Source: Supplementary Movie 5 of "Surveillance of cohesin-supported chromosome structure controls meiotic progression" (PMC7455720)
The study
The authors remove meiotic cohesin or parts of the synaptonemal complex (SC, the structure joining paired homologous chromosomes) from worm germline nuclei at chosen times, and test what follows in those nuclei.

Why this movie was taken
To track PLK-2 spots in one pachytene nucleus of a live, immobilised adult syp-2::AID worm after 2 h on auxin, which degrades the SC protein SYP-2. A companion movie shows a syp-2 mutant nucleus. Grey-white signal is PLK-2::GFP; this kinase forms aggregates on the nuclear envelope, linked to chromosome ends, in early meiotic prophase. Small spheres mark aggregates tracked by software (Imaris); lines are their paths, coloured by speed from purple (0.003) to red (0.700), units not printed. Single panel; aligned maximum projections of z-stacks. Scale bar 0.5 µm. The paper gives 5 s intervals over 7 min; the printed clock runs only to 1 min 23 s, apparently counting 1 s per frame.

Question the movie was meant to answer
Do the PLK-2::GFP aggregates move, and if so, along what paths and how fast?

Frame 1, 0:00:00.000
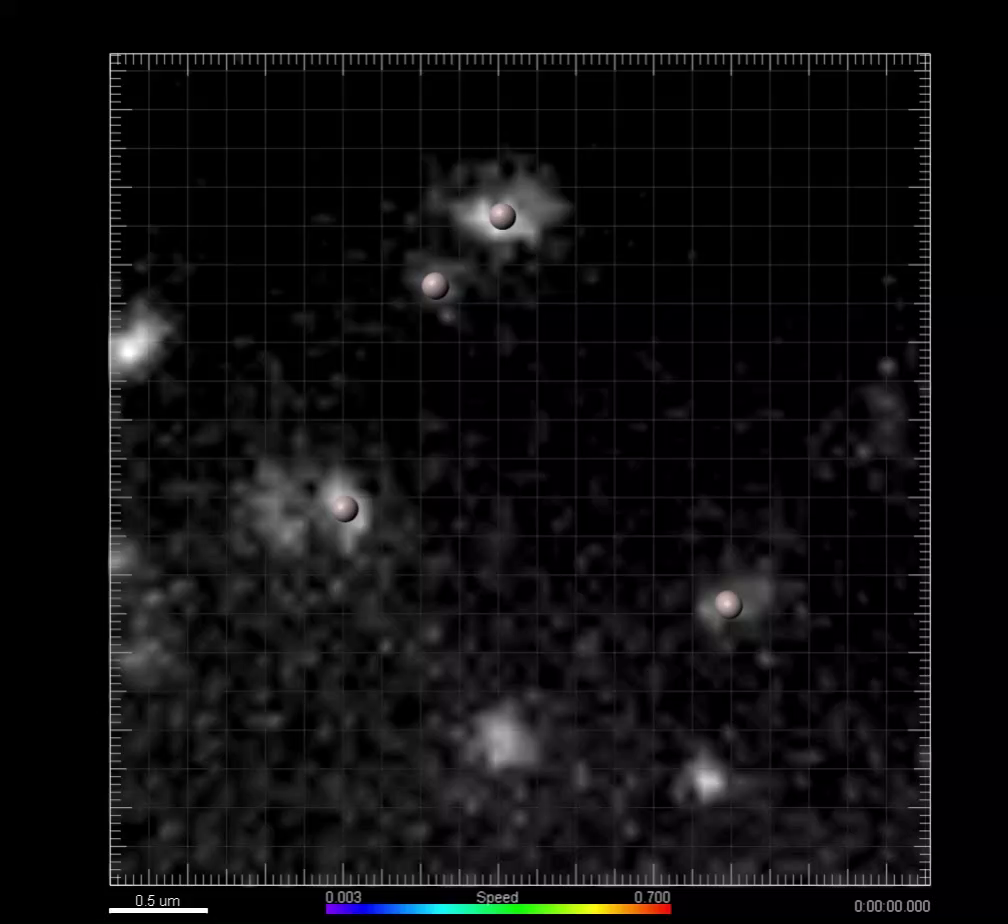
In this pachytene germline nucleus, PLK-2 is gathered in discrete aggregates rather than spread evenly, the arrangement expected of kinase held at chromosome ends on the nuclear envelope. From other work, pairing-centre proteins recruit PLK-2 to one end of each chromosome in early prophase. There it promotes phosphorylation of SUN-1, which with ZYG-12 bridges the envelope and couples chromosome ends to dynein and microtubules outside. The resulting movements bring ends together and help homologues pair. Once the SC has assembled, PLK-2 normally leaves the envelope for the SC, and mobility falls.

Here SYP-2 has been depleted for 2 h, so the experiment asks whether losing the SC after it has formed leaves chromosome ends with PLK-2 aggregates that move as in early prophase.

Four aggregates are marked for tracking: a broad one about half a micrometre across, a fainter one roughly 0.5 µm from it, and two on opposite sides of the field. Several unmarked patches may lie on this envelope or on neighbouring nuclei; the projection flattens depth. The larger patches could hold several chromosome ends, though PLK-2 alone cannot show that. No paths exist yet, so this frame establishes clustering, not motion.

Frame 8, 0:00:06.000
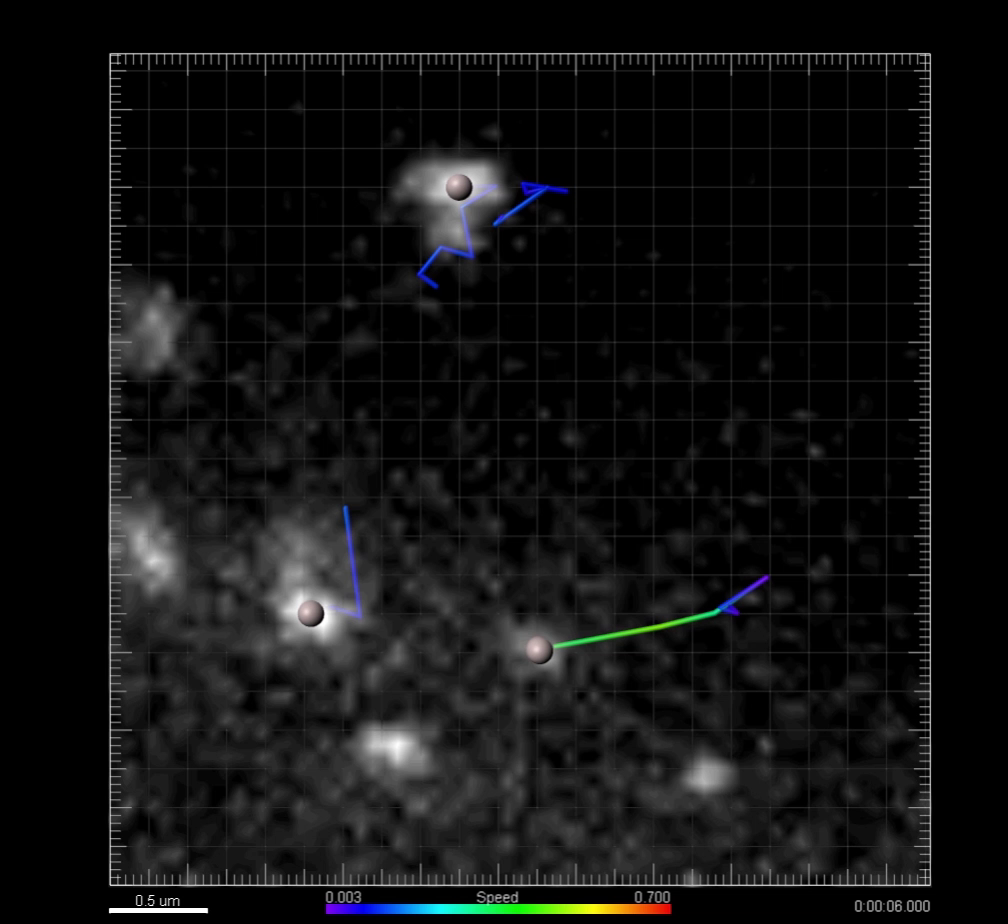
PLK-2 aggregates are moving along separate paths, so after SYP-2 depletion at least some chromosome ends in this nucleus appear to be mobile. One tracked aggregate first jitters back and forth, then runs almost 1 µm in a straight line over the last two steps, roughly 0.1 µm/s at the paper's 5 s interval. A run-and-pause pattern fits dynein pulling through SUN-1/ZYG-12, though motors are not visible here. Whole-nucleus drift is unlikely to explain it, because another, unmarked aggregate barely shifts.

The two neighbouring aggregates converge: the fainter one zigzags up to the larger, and their signals join into one patch carrying one marker. This may be two ends meeting, but flattened depth could also overlay them, and neither homology nor lasting association can be inferred. The aggregate on the far side ends about 0.5 µm from its start. It has two lobes from the outset, about 0.35 µm apart, so it may hold more than one end. Its marker drops out midway although its PLK-2 signal stays visible, 0.15 to 0.3 µm to one side of the straight segment. That segment is therefore interpolated and does not show the real path.

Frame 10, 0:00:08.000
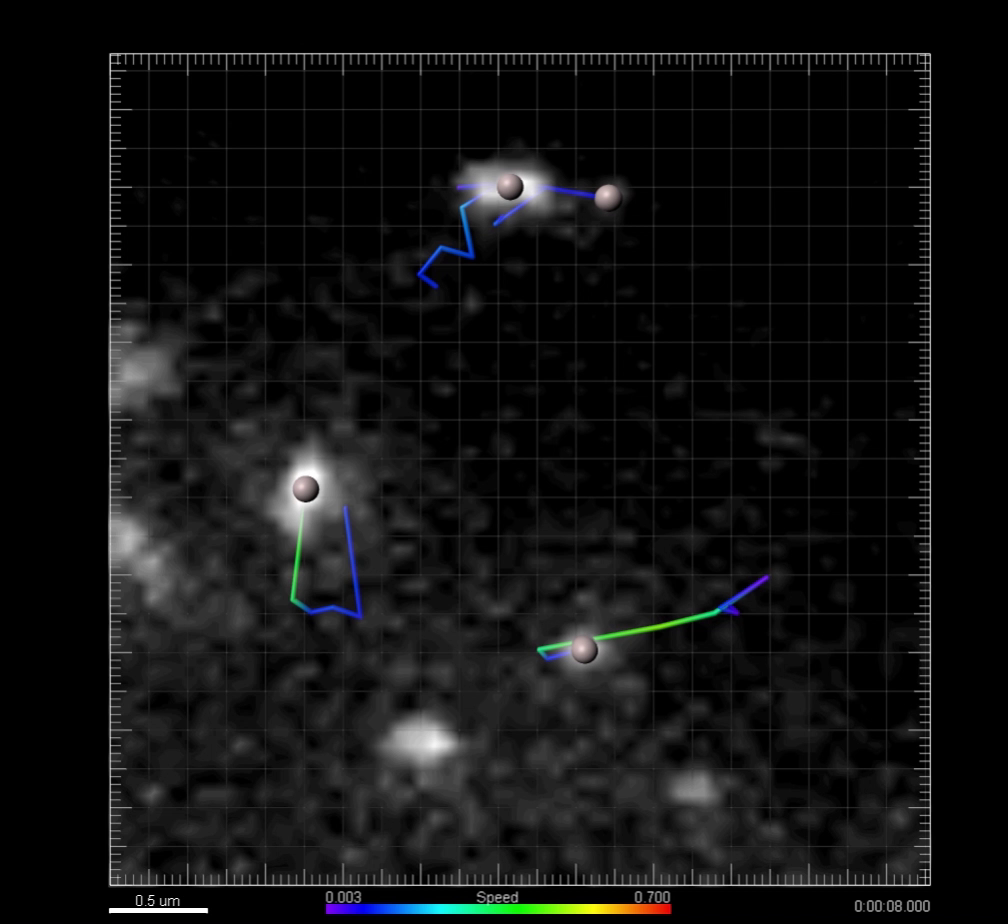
PLK-2 aggregates, and presumably the chromosome ends they mark, are alternating runs, pauses and reversals rather than travelling steadily. The aggregate that ran almost 1 µm has stalled and moved about 0.2 µm back, more slowly. The one on the far side, after a small shift, jumps about 0.6 µm in one step (roughly 0.1 µm/s at 5 s intervals), returning close to its starting point. These changes of direction fit intermittent dynein engagement, perhaps opposed by chromatin tension. A faint patch lay beside the second aggregate beforehand, so the tracker may have switched spots.

Their differently directed moves argue again against simple drift, although several aggregates share a slight sideways shift.

The apparent merger now needs qualifying: a second marker reappears about 0.5 µm from the bright patch, on very weak signal. Either the ends separated or only overlapped in projection. The gap was bridged by a straight line, and the bright patch carries the originally fainter aggregate's track, so identities may have been exchanged.

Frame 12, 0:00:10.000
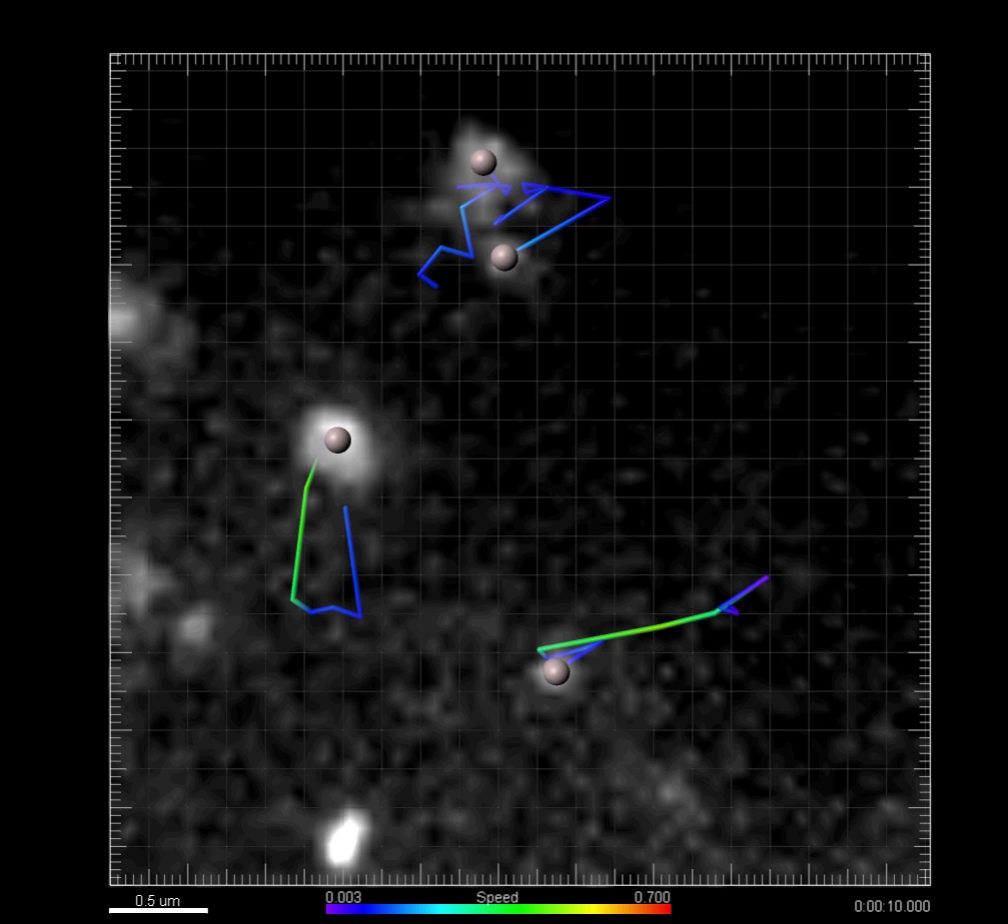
PLK-2 aggregates keep trading runs and pauses, and the chromosome ends they presumably mark do so at different moments. The one that had just jumped 0.6 µm continues about 0.3 µm in the same direction, then almost stops. As it stops, a bright unmarked aggregate that had hardly moved in the preceding step appears to leap about 0.6 µm, or roughly 0.1 µm/s at 5 s intervals. The earlier long runner edges back along its path, then reverses about 0.3 µm. Several share a sideways component, so some drift is possible, but it cannot explain such unequal moves. Independent, intermittent coupling to dynein is the likelier cause.

The bright patch first extends a lobe, then dims and spreads as two markers reappear about 0.5 µm apart. This suggests loosely associated ends separating rather than a stable merger, although movement in depth would look similar. The second marker was lost for a step, so its straight 0.6 µm segment is probably interpolated.

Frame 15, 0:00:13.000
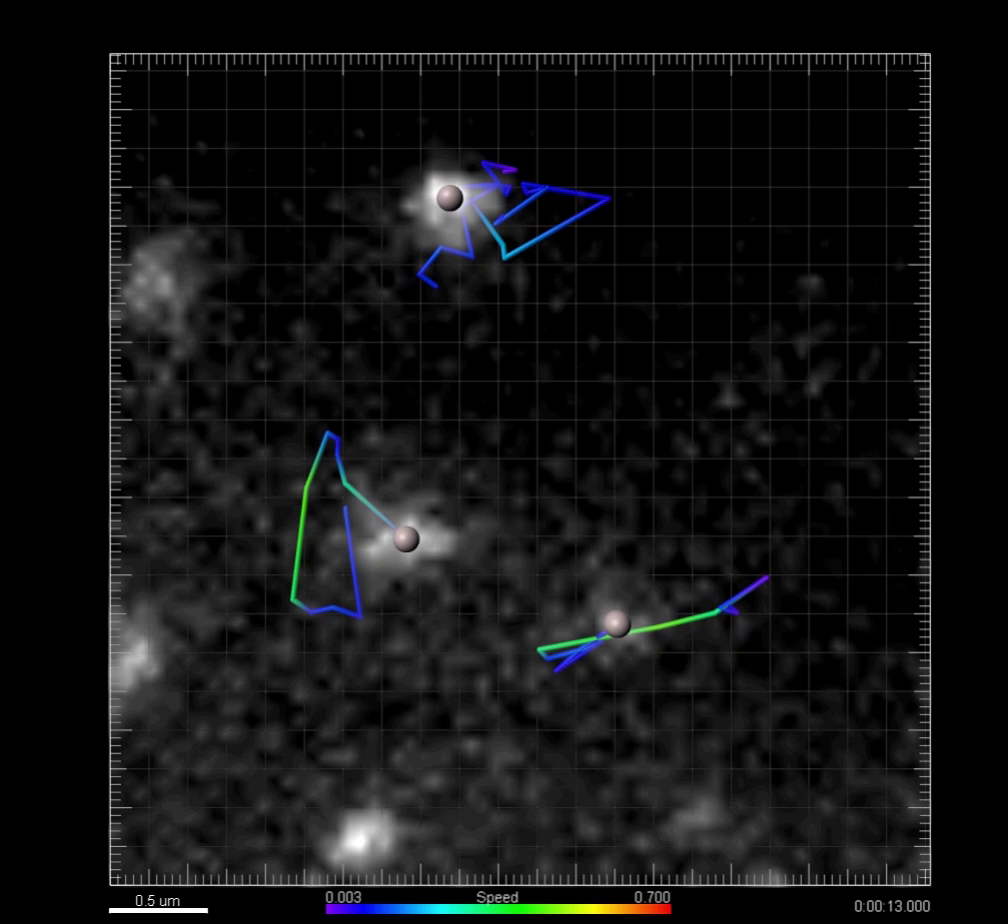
PLK-2 aggregates, and presumably the chromosome ends they mark, keep moving independently, and one now speeds up as it changes shape. The aggregate on the far side creeps about 0.1 and then 0.15 µm before covering 0.4 µm in the last step, roughly 0.08 µm/s at 5 s intervals. Its compact round signal becomes dimmer and drawn out. That could mean several ends being pulled apart under uneven dynein force, but motion during z-stack acquisition or a shift in depth would look similar.

The early long runner reverses and goes back some 0.4 µm close to its old path in uneven steps; its weak PLK-2 signal makes these positions less certain. With the far-side aggregate moving the opposite way along one axis, drift alone fails again.

The separated pair comes together once more: the second aggregate moves about 0.35 µm toward the first, and their signals condense into one brighter patch with one marker. Repeated joining and parting suggests transient encounters, though projection overlap remains possible.

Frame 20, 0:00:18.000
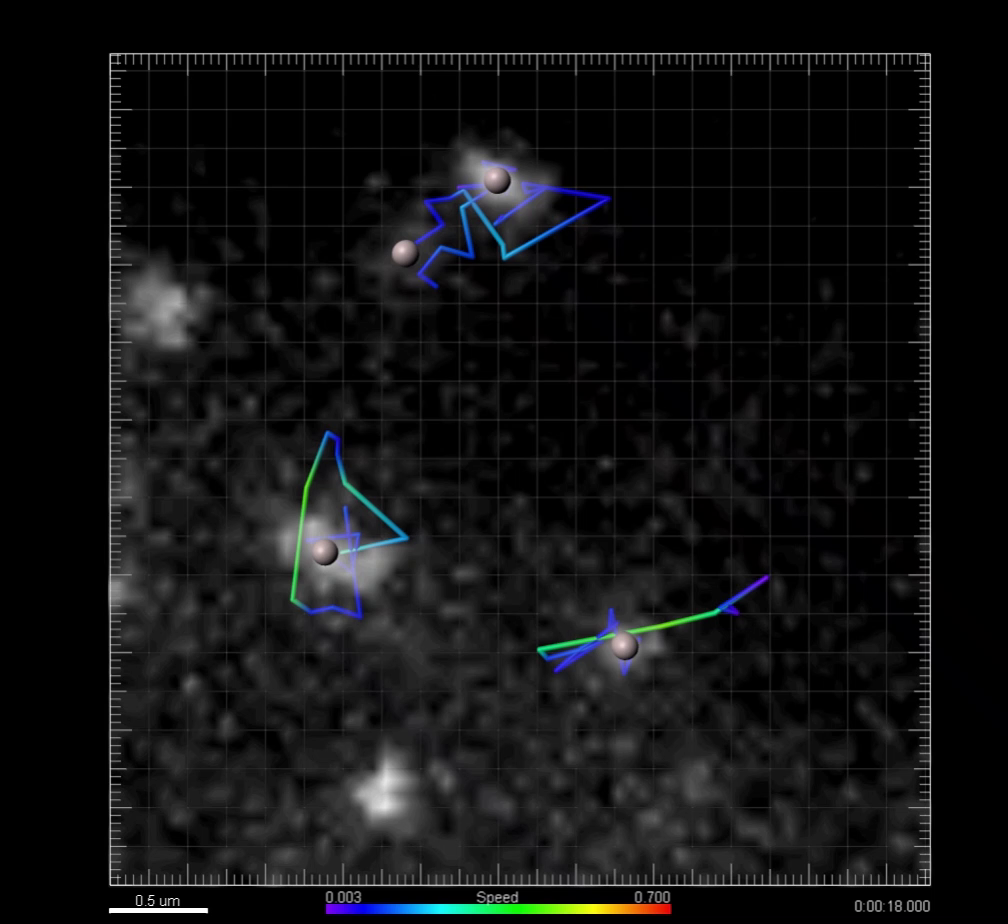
PLK-2 aggregates now mostly move in short, reversing steps, as if their chromosome ends were held within small territories between long runs. The far-side aggregate goes straight back on its last move, about 0.35 µm in one step (roughly 0.07 µm/s at 5 s intervals), then wanders within about 0.25 µm. It compacts on returning, then spreads into two dim lobes with the marker between them. This favours a loose cluster of several ends, so part of the jitter may reflect a shifting centroid.

The early long runner pauses, then moves about 0.3 µm across its old axis and partly back, so it is not confined to one line. Chromatin tension opposing brief dynein pulls could explain such reversals, though passive jitter and weak signal could contribute.

The joined pair splits again, to about 0.4 and then 0.6 µm, strengthening the case for transient contact; the departing spot is very faint and its track is missing for one step. Two unmarked aggregates shift in opposite directions, which simple translation cannot produce.

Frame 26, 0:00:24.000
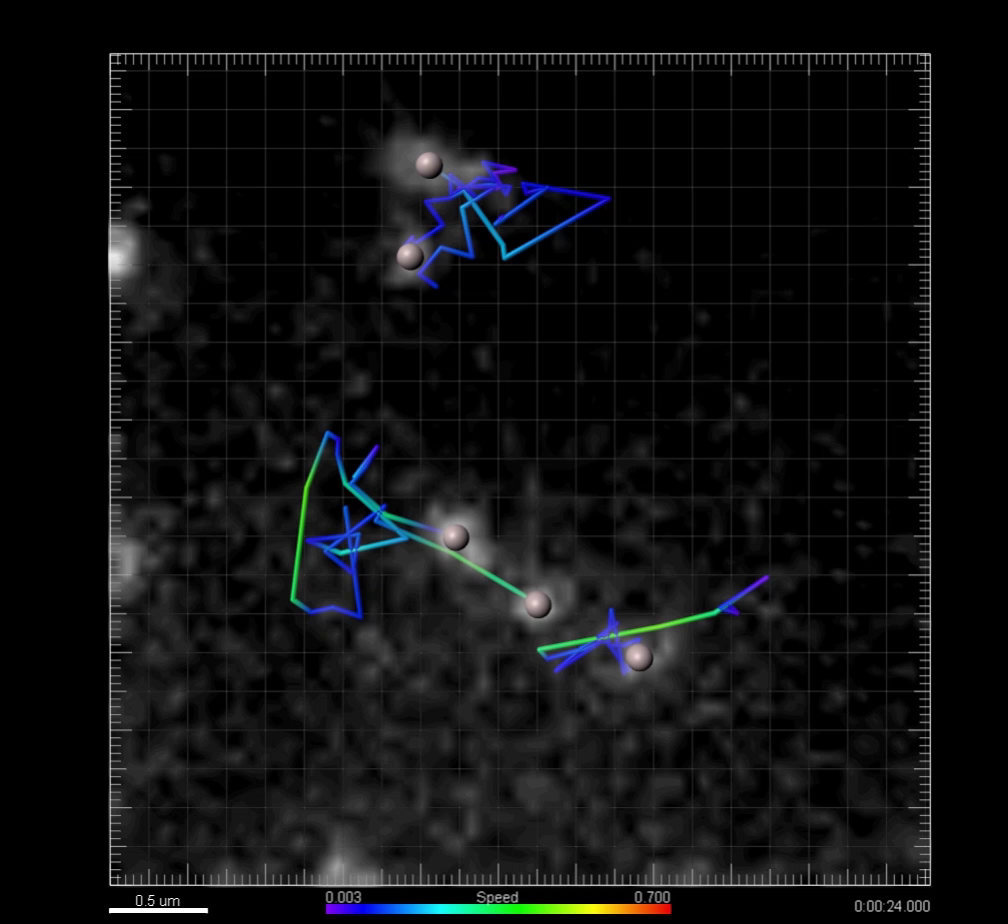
The far-side PLK-2 cluster is coming apart into two mobile aggregates, which supports the idea that it held more than one chromosome end. It first shifts about 0.4 µm and resolves into two spots roughly 0.3 µm apart. The spots briefly merge, then separate and travel the same way, toward the early long runner. In the last step the leader covers about 0.5 µm and the follower about 0.4 µm, roughly 0.1 and 0.08 µm/s at 5 s intervals, widening their gap to just over 0.5 µm. Following one route at unequal speeds suggests dynein pulling along shared or neighbouring microtubules, or a leader still tethered to the follower; neither is visible. While merged they carried one marker, so who leads is uncertain.

The early long runner stays within about 0.2 µm, and an unmarked aggregate heads away in another direction, so drift cannot explain the run.

The other pair merges for one step and reopens to about 0.5 µm. Its weaker partner now shows distinct PLK-2 signal, strengthening the case for two real aggregates.

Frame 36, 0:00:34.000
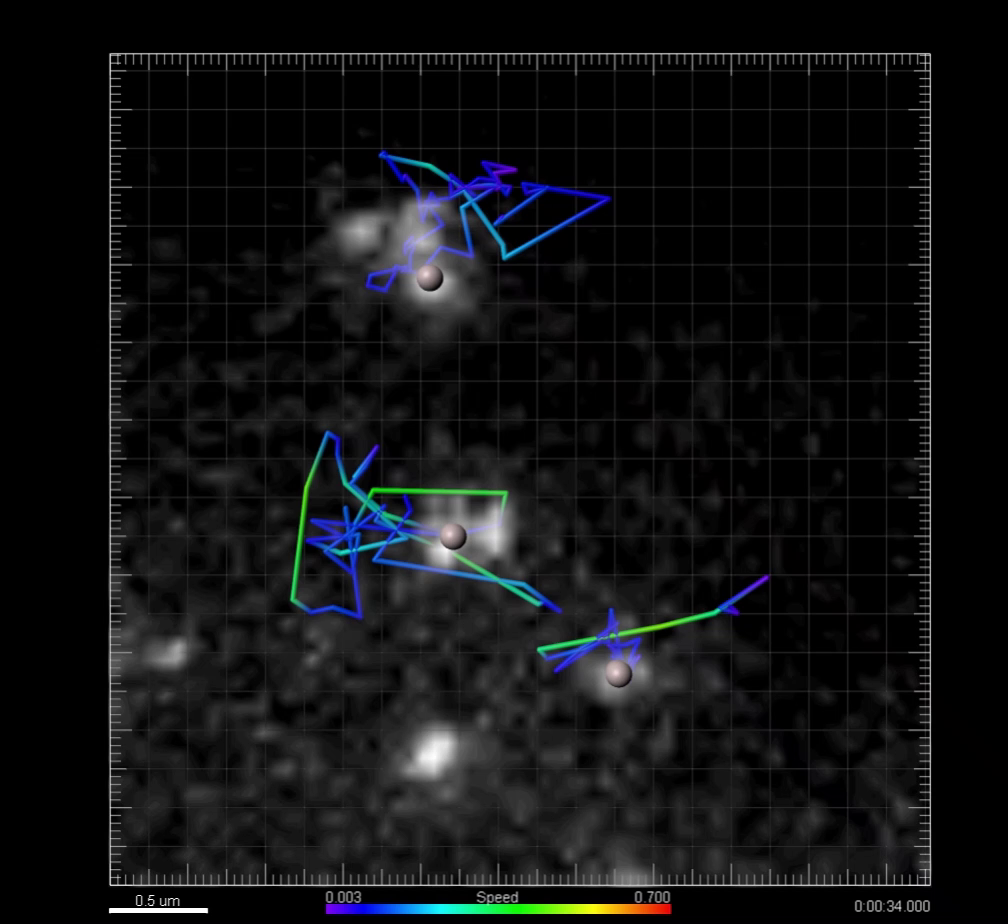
The far-side pair of PLK-2 aggregates comes apart and rejoins repeatedly, so the earlier "coming apart" was transient. The two first meet as one bright patch about 0.4 µm from the early long runner, leaving their old territory empty; two steps later an elongated bright patch lies back there, about 1.3 µm away. If it is the same cluster, it averaged roughly 0.13 µm/s at 5 s intervals, the largest excursion so far. Dynein reversing pull, or recoil of stretched chromatin, could do this; the track gaps are interpolated, and a swap with another aggregate is possible. The patch then splits, one spot jumps nearly 0.7 µm in a step (0.14 µm/s), and the two finish as adjacent lobes under one marker.

The early runner stays within about 0.2 µm, while a bright unmarked aggregate moves about 0.5 µm toward the tracked groups over the last three steps, still roughly 1 µm from them, so motion remains independent. Whether it belongs to this nucleus or a neighbour is unclear.

The other pair spreads into at least three PLK-2 lobes, suggesting more than two ends, with the markers following only some of them.

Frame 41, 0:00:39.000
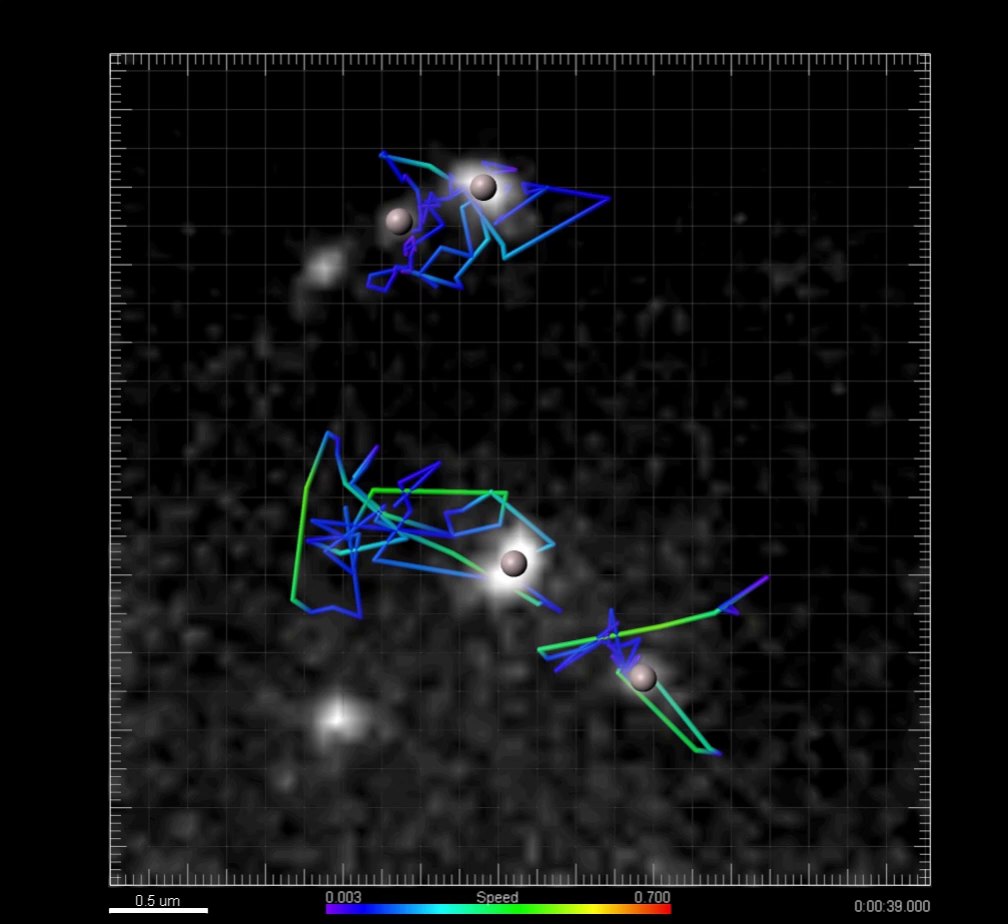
The early long runner breaks out of its confined jitter and goes out and back almost on one line, suggesting that its chromosome end was pulled and then returned. It moves about 0.55 µm in one step, pauses for two steps, then returns nearly as far in one step (each about 0.1 µm/s at 5 s intervals), stopping within 0.15 µm of its start. Dynein engagement followed by elastic recoil, or by an opposite pull, could explain this; its faint PLK-2 signal leaves a spot switch possible.

The far-side pair merges, splits to about 0.3 µm, then moves some 0.4 µm in one step and condenses into one bright patch. The other group likewise gathers most of its lobes into a compact patch, leaving a weaker partner about 0.45 µm away and a separate unmarked spot. The ends thus appear to keep regrouping rather than settling. The bright unmarked aggregate creeps about 0.5 µm the opposite way over the interval, so shared drift again fails.

